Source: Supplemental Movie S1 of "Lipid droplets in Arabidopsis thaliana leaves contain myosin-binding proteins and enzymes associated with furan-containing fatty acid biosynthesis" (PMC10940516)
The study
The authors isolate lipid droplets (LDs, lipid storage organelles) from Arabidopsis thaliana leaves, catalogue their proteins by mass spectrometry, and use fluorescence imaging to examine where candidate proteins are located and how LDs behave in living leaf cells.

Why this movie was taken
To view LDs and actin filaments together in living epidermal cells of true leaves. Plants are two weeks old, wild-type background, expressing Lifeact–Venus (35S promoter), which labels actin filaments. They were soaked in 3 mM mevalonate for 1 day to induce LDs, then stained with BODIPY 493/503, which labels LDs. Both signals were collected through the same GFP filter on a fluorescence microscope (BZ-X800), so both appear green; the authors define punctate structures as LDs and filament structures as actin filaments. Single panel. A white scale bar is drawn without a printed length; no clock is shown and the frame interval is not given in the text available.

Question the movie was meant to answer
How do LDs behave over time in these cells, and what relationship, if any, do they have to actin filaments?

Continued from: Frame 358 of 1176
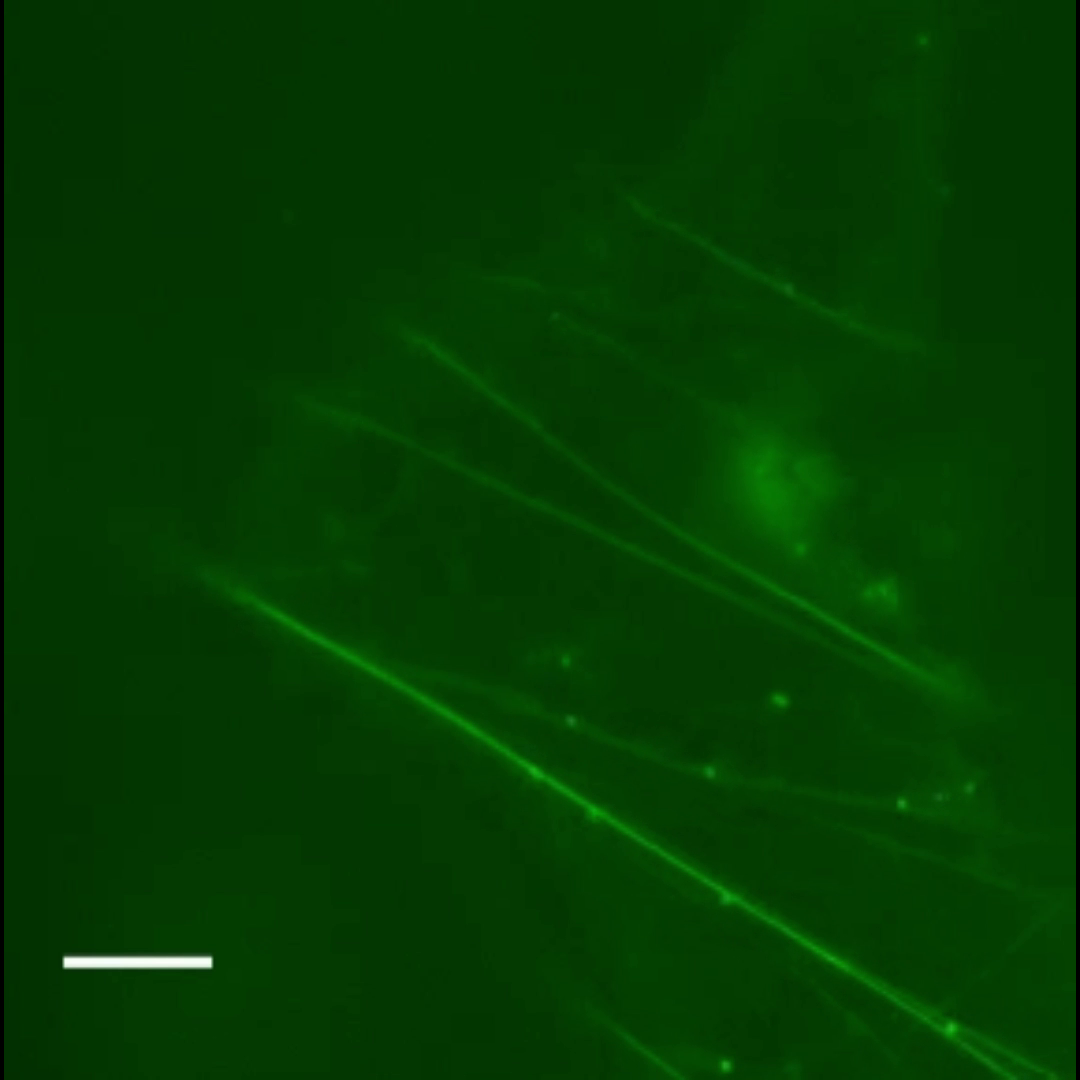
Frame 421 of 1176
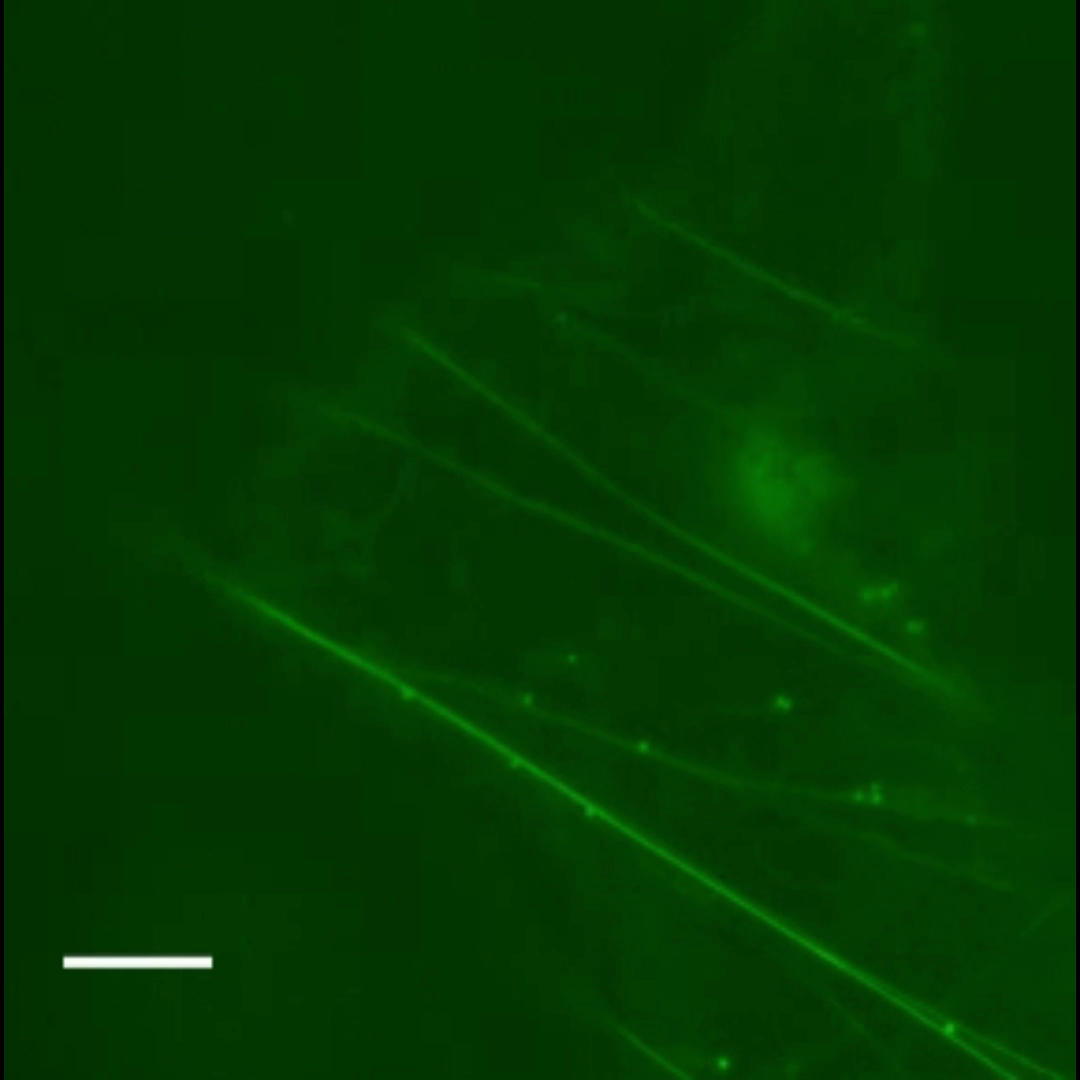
Actin-guided transport continues, but the droplets, filaments and spacing match the interval ending at frame 148, supporting the view that the recording has restarted. This is a second look at the same events, not a replicate.

On the brightest bundle, the first and third droplets each advance about one scale-bar length, while the one between them covers little more than half that. On the fainter branch, the lead droplet advances early and then stops abruptly while the next keeps a steady pace. Droplets sharing one track thus behave differently, more like individually engaged cargo than passive flow, with loss of motor engagement or ER tethering as possible brakes.

The crowd behind them forms in sequence: the front droplet slows, the second catches it, then the third arrives, and they settle partly side by side without visibly merging. Near the presumed nucleus, the cluster stretches before one punctum leaves, as if a member of a loose group were pulled free, though fission is not excluded.

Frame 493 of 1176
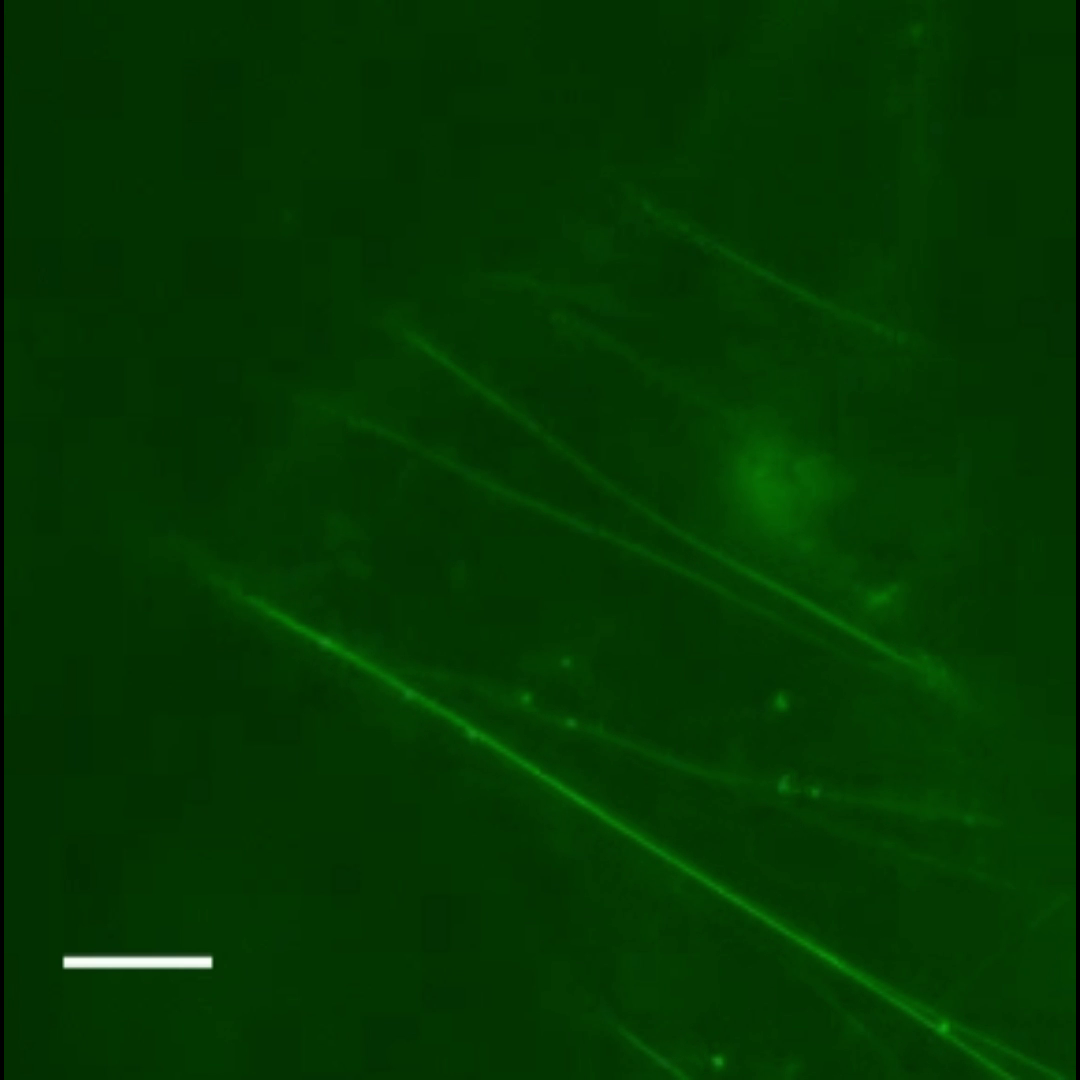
Transport along the actin cables continues, repeating the interval that ended at frame 220, so the events are not new, but their timing is clearer. On the brightest bundle, the last droplet covers almost one scale-bar length, the middle one slightly less and the leader only about two thirds, so the train compacts again.

On the fainter branch, the lead droplet stays parked while the next approaches at a nearly constant rate. The crowd behind starts slowly and gathers speed; late in the interval one member stops as the others move faster and a gap opens. This fits loosely associated droplets in which one loses its motor or catches on a tether, perhaps to ER, rather than a shared flow slowing down.

The punctum near the presumed nucleus creeps toward the neighbouring cable rather than along it, at roughly a third of the fastest droplet's pace. That could be drift in the cytoplasm or towing by a fine, unseen filament; it ends overlapping the cable, without yet showing cable-guided travel.

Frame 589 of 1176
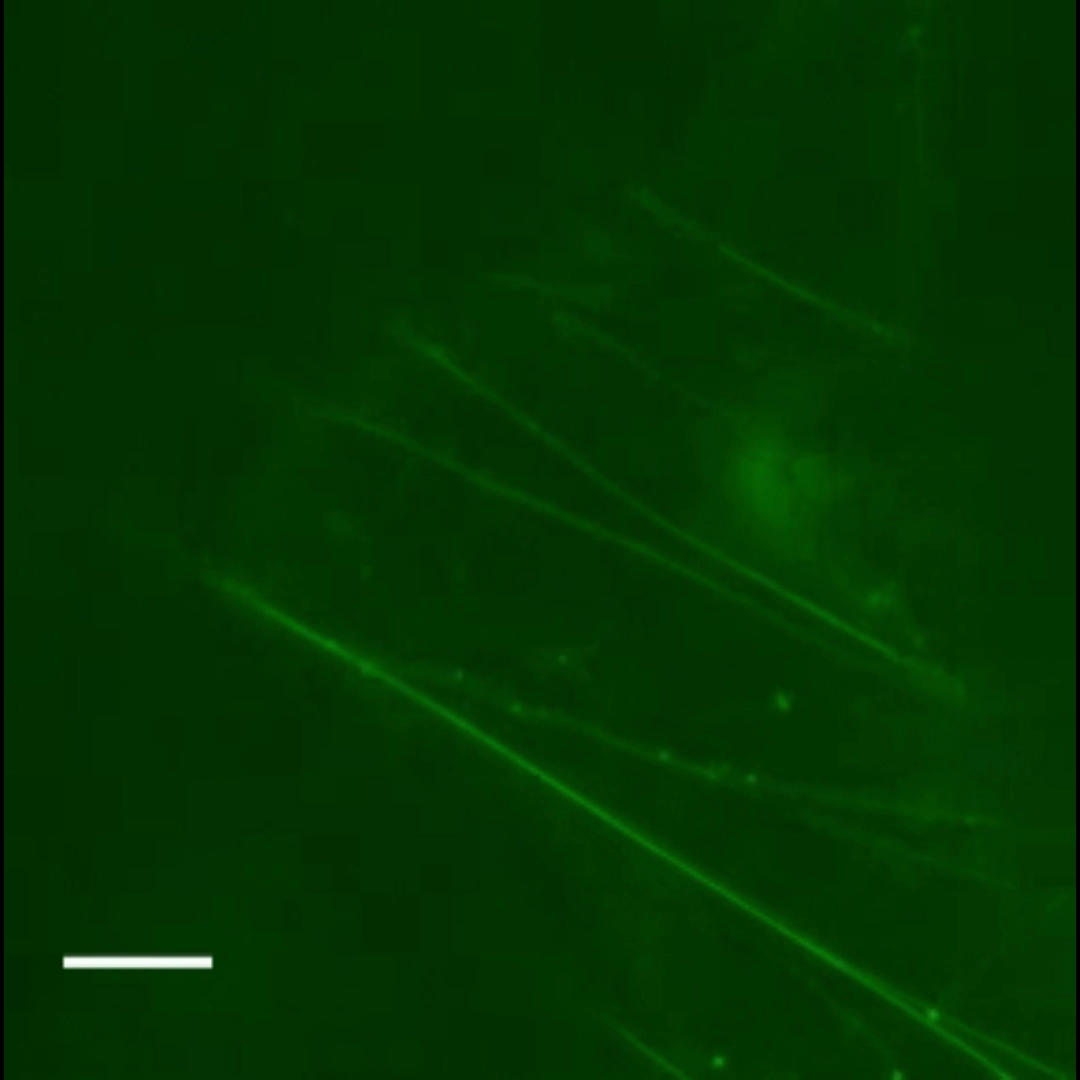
Droplets keep moving along actin without another reset, so the later part of this interval appears to go beyond the first showing and offers new evidence. On the fainter branch, the formerly parked leader creeps, then pulls away. The droplet behind nearly halts at about the place where the leader had parked, then edges on. Two droplets hesitating at one site suggest a local obstacle, such as a filament junction or ER tether, rather than only chance motor detachment.

Farther back, the irregular punctum comes apart: its front member advances about four fifths of a scale-bar length, leaving a fainter companion behind. The rearmost droplet pauses, then resumes, so stops are repeatedly reversible. On the brightest bundle, the last droplet runs steadily and slows late, while those ahead fade from view toward the dim end. The droplet at the split creeps slightly again, supporting hindered movement rather than firm anchorage. The off-cable pair stays put.

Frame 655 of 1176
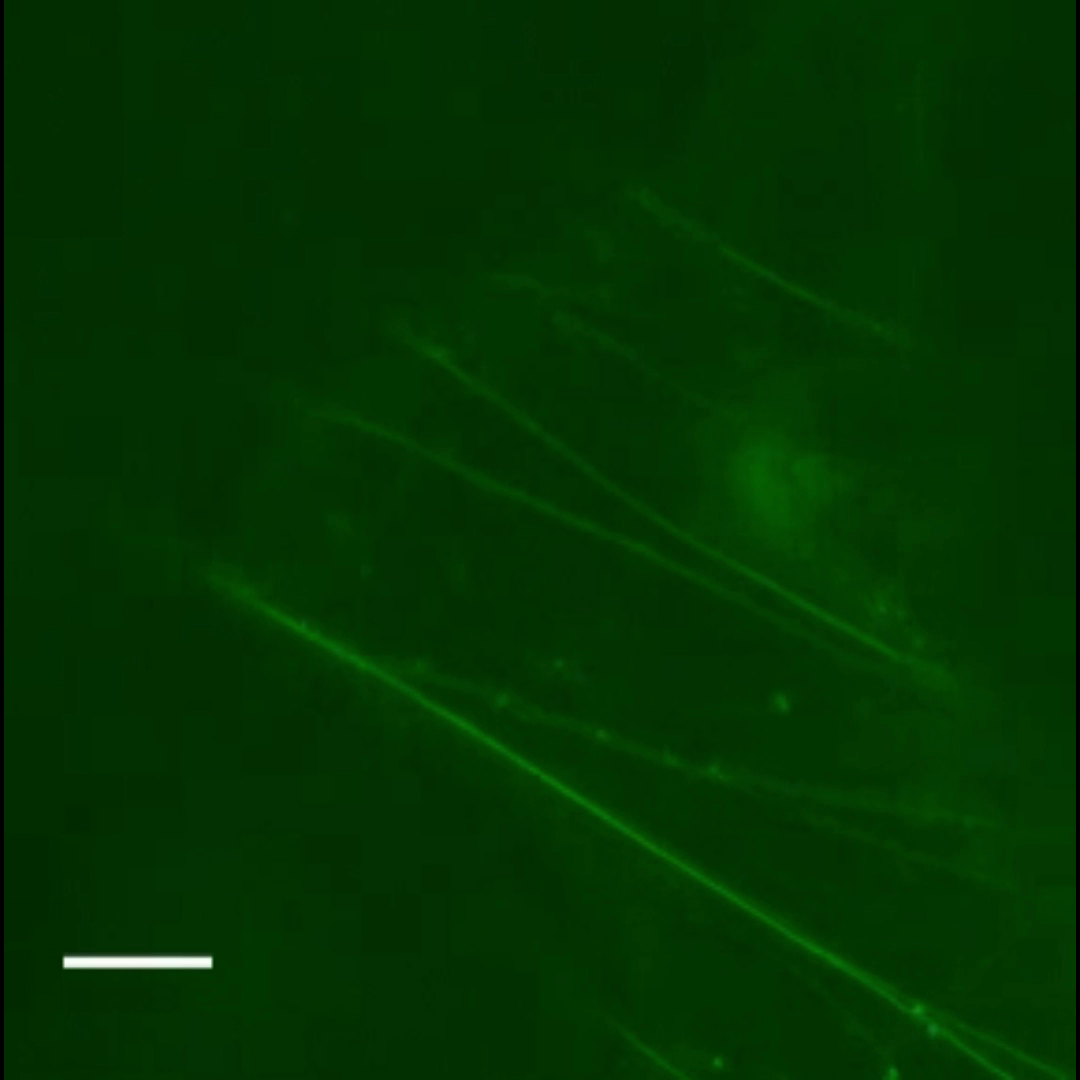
Transport continues with new events, and one stretch of the fainter branch again slows its cargo. The second droplet barely creeps near where the leader once parked, while the leader moves on in steps and the third droplet advances about two-fifths of a scale-bar length, closing the gap behind the slow one. This strengthens the idea of a local hindrance, such as a filament junction or ER tether.

Farther back, the rearmost droplet reaches its faint companion and they overlap as one irregular punctum. Two puncta are then seen again, one ahead and one near the meeting place, so this was contact or overlap, not lasting fusion. Either droplet could be the one that went ahead.

At the bundle's split, a newcomer arrives along one arm and draws close behind the droplet there, which creeps slightly onward. The site thus still admits traffic. The off-cable pair remains in place and the main cables persist, consistent with actin acting as stable track.

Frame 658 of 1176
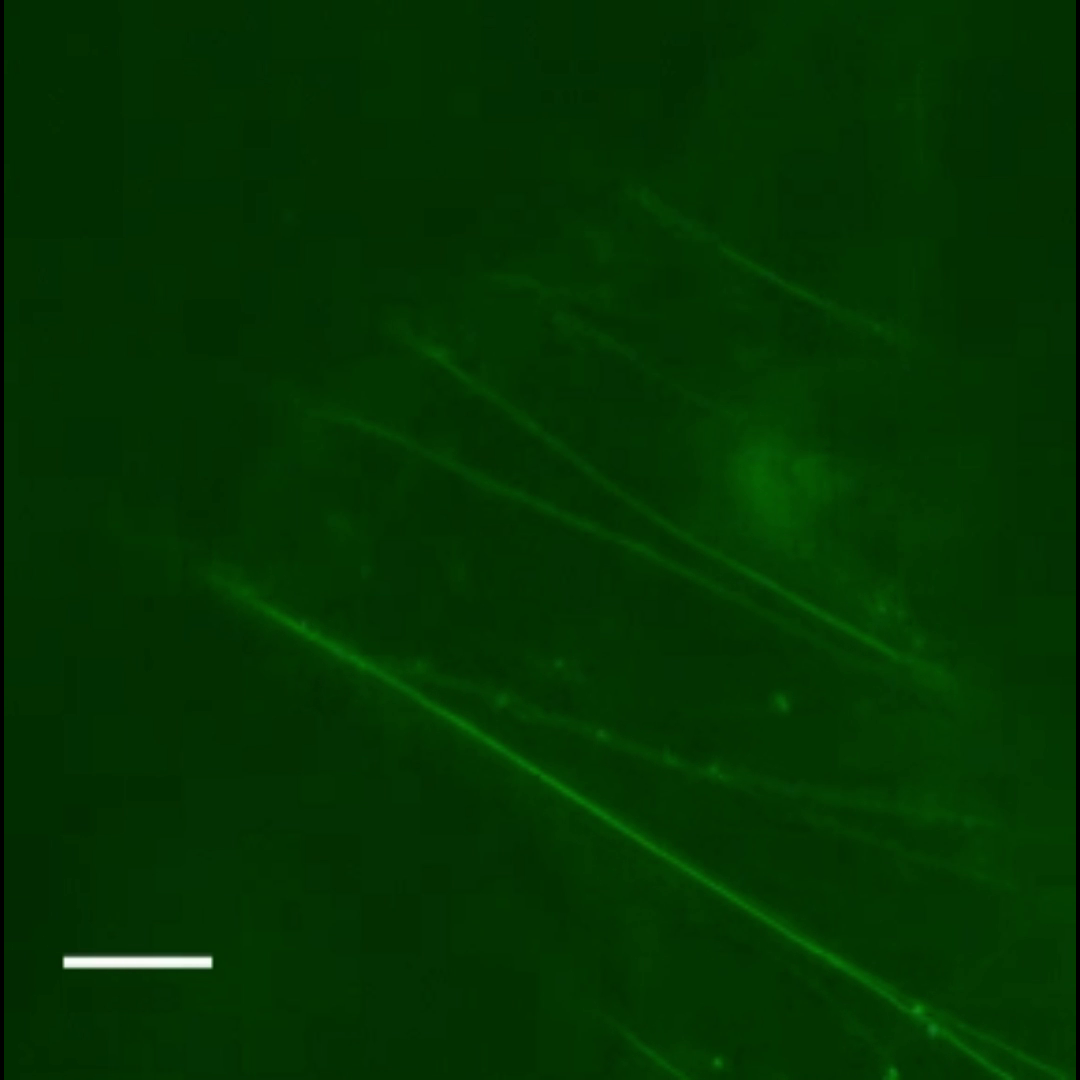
The system did not visibly change over these three frames. The droplets on the fainter branch, including the one creeping near the hesitation site and the third closing in behind it, hold their spacing. So do the two droplets at the bundle's split and the off-cable pair, and the actin cables keep their layout.

This does not show that transport has stopped. At the pace of the preceding interval, the third droplet would be expected to advance only about one-fiftieth of a scale-bar length in three frames, too little to tell from stillness here. A repeated exposure would look the same. The newcomer and the droplet ahead of it remain two distinct puncta, but so short a view cannot say whether the newcomer has been held up there or is still moving. The evidence for a local hindrance on the fainter branch is neither strengthened nor weakened.

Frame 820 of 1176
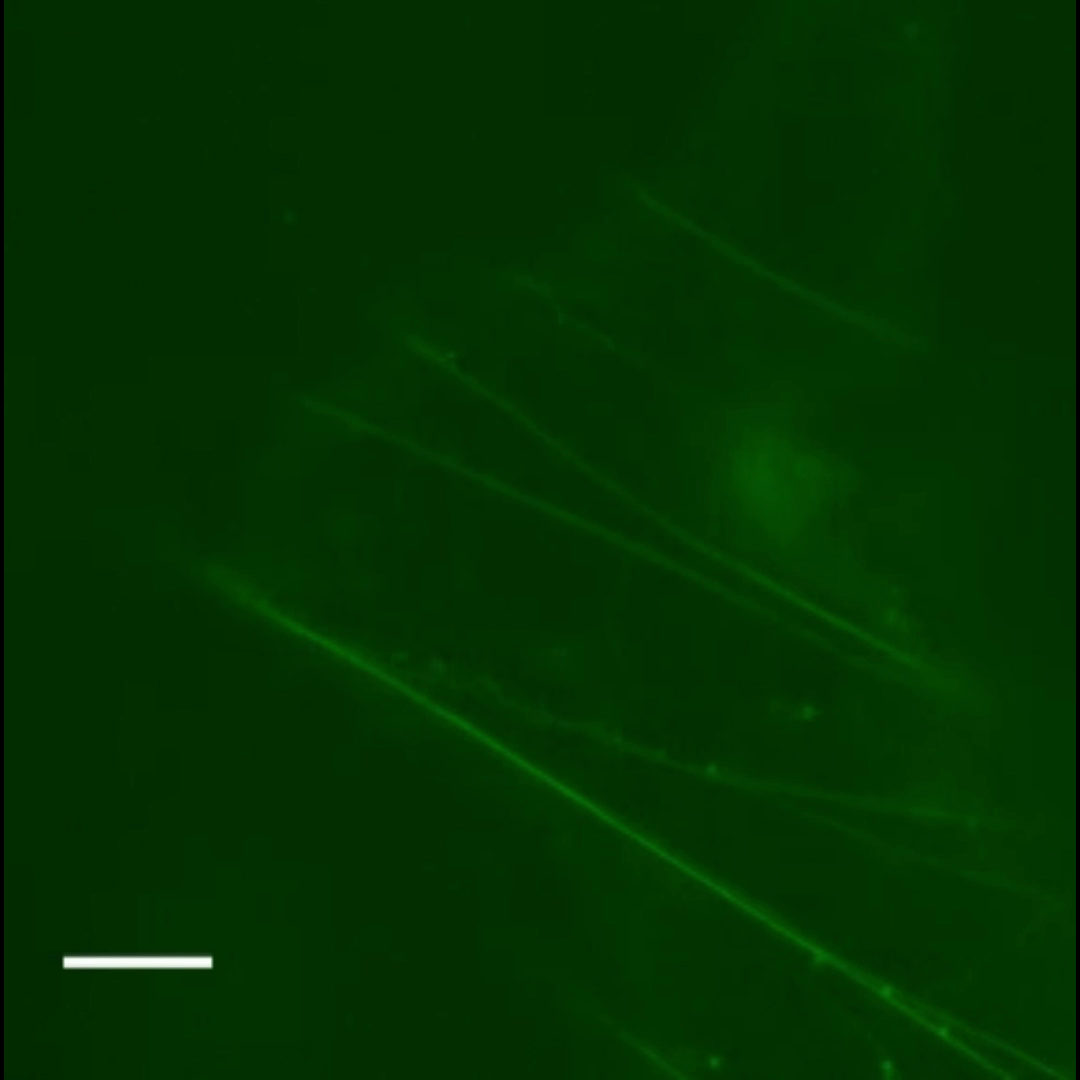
Actin-guided transport continues, and the bundle's split proves passable. The newcomer and the droplet there first overlap as one punctum that creeps at the slower droplet's pace. Two then reappear: one runs nearly 0.6 scale-bar lengths down the shared bundle, while the other creeps on just ahead of the old meeting place. This was contact without lasting fusion, and either droplet could be the one that left, perhaps as a motor carried it past a stalled neighbour. Another droplet has meanwhile followed along the same arm and now sits near the split behind them.

On the fainter branch, the second droplet leaves the place where it had hesitated and runs about 0.7 scale-bar lengths, catching the leader, which is now the one nearly parked, close to the branch's junction with the bundle. The third droplet then crosses the hesitation site without slowing, covering more than 0.8 scale-bar lengths at a steady pace before it dims. The site is therefore no fixed barrier; any junction or ER tether there must act briefly or on particular droplets. Behind them, two droplets on the same filament hardly move, which argues against bulk flow along this branch.

The off-cable pair, stationary until now, drifts about a fifth of a scale-bar length the opposite way, so its restraint is not rigid; slow cytoplasmic movement or a shifting ER tether could explain this.

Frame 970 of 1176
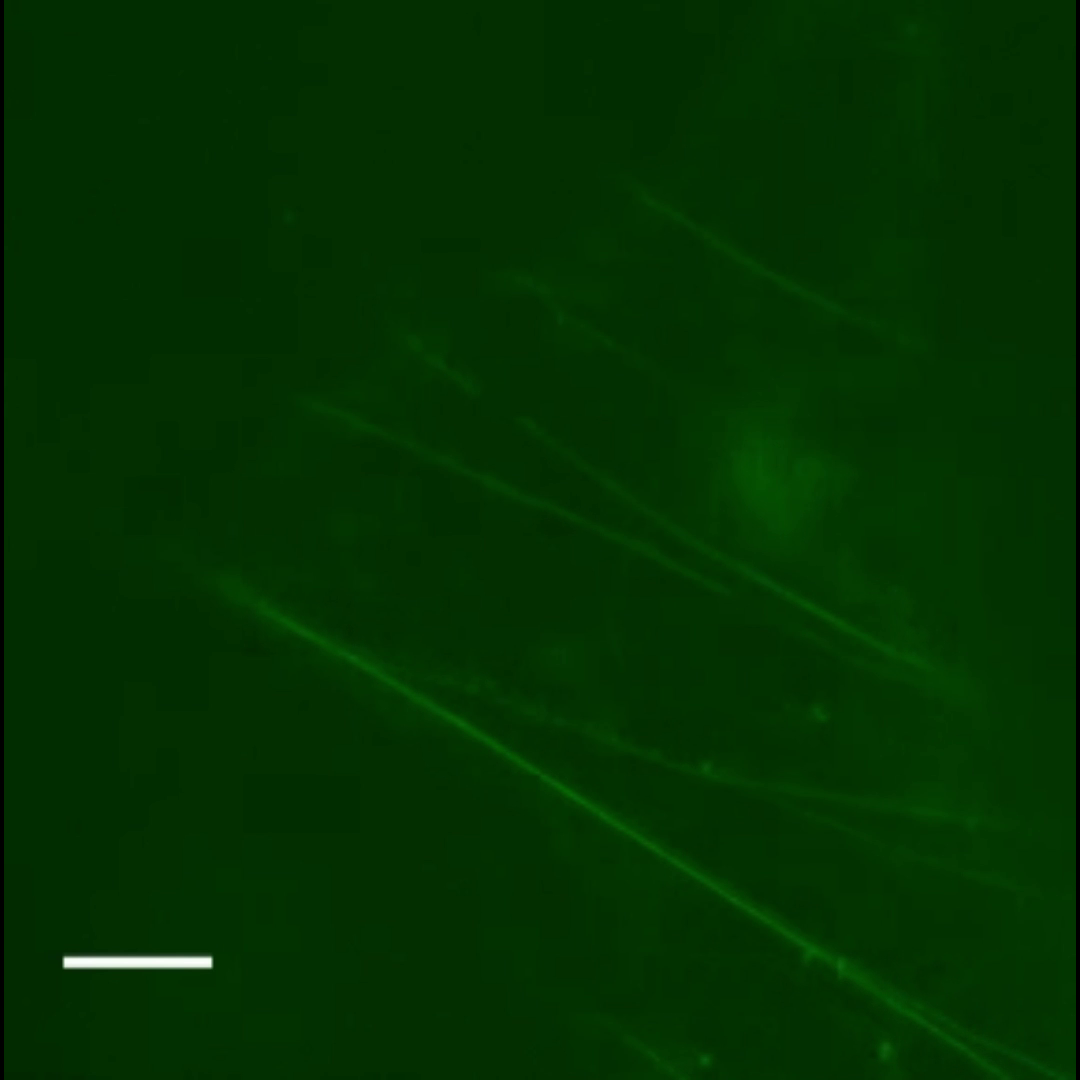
Traffic along the bright actin bundle queues behind a stalled droplet. The droplet that had run ahead from the split edges forward briefly, then stalls. The one behind it creeps on, and the third, last seen near the split, runs up the bundle and catches it late in the interval, having covered about 0.8 scale-bar lengths. On contact the two overlap, and the slow droplet's position then shifts forward about four times as fast as before, leaving nothing visible behind. The faster droplet may be towing or pushing the slower one, as a motor-bearing organelle can carry another (a mode called hitchhiking, PMC13680970), although the slow droplet regaining its own motor would look the same. The gap to the stalled leader shrinks by more than half.

On the fainter branch, the most visible droplet scarcely moves, while dim puncta farther along can no longer be followed. The off-cable pair drifts only slightly.

Two of the cables nearer the presumed nucleus, continuous at first, now show breaks, one after the other. Actin severing or local disassembly could do this, but the cut ends do not visibly retract, and in this dim video, bleaching plus compression could erase faint stretches.

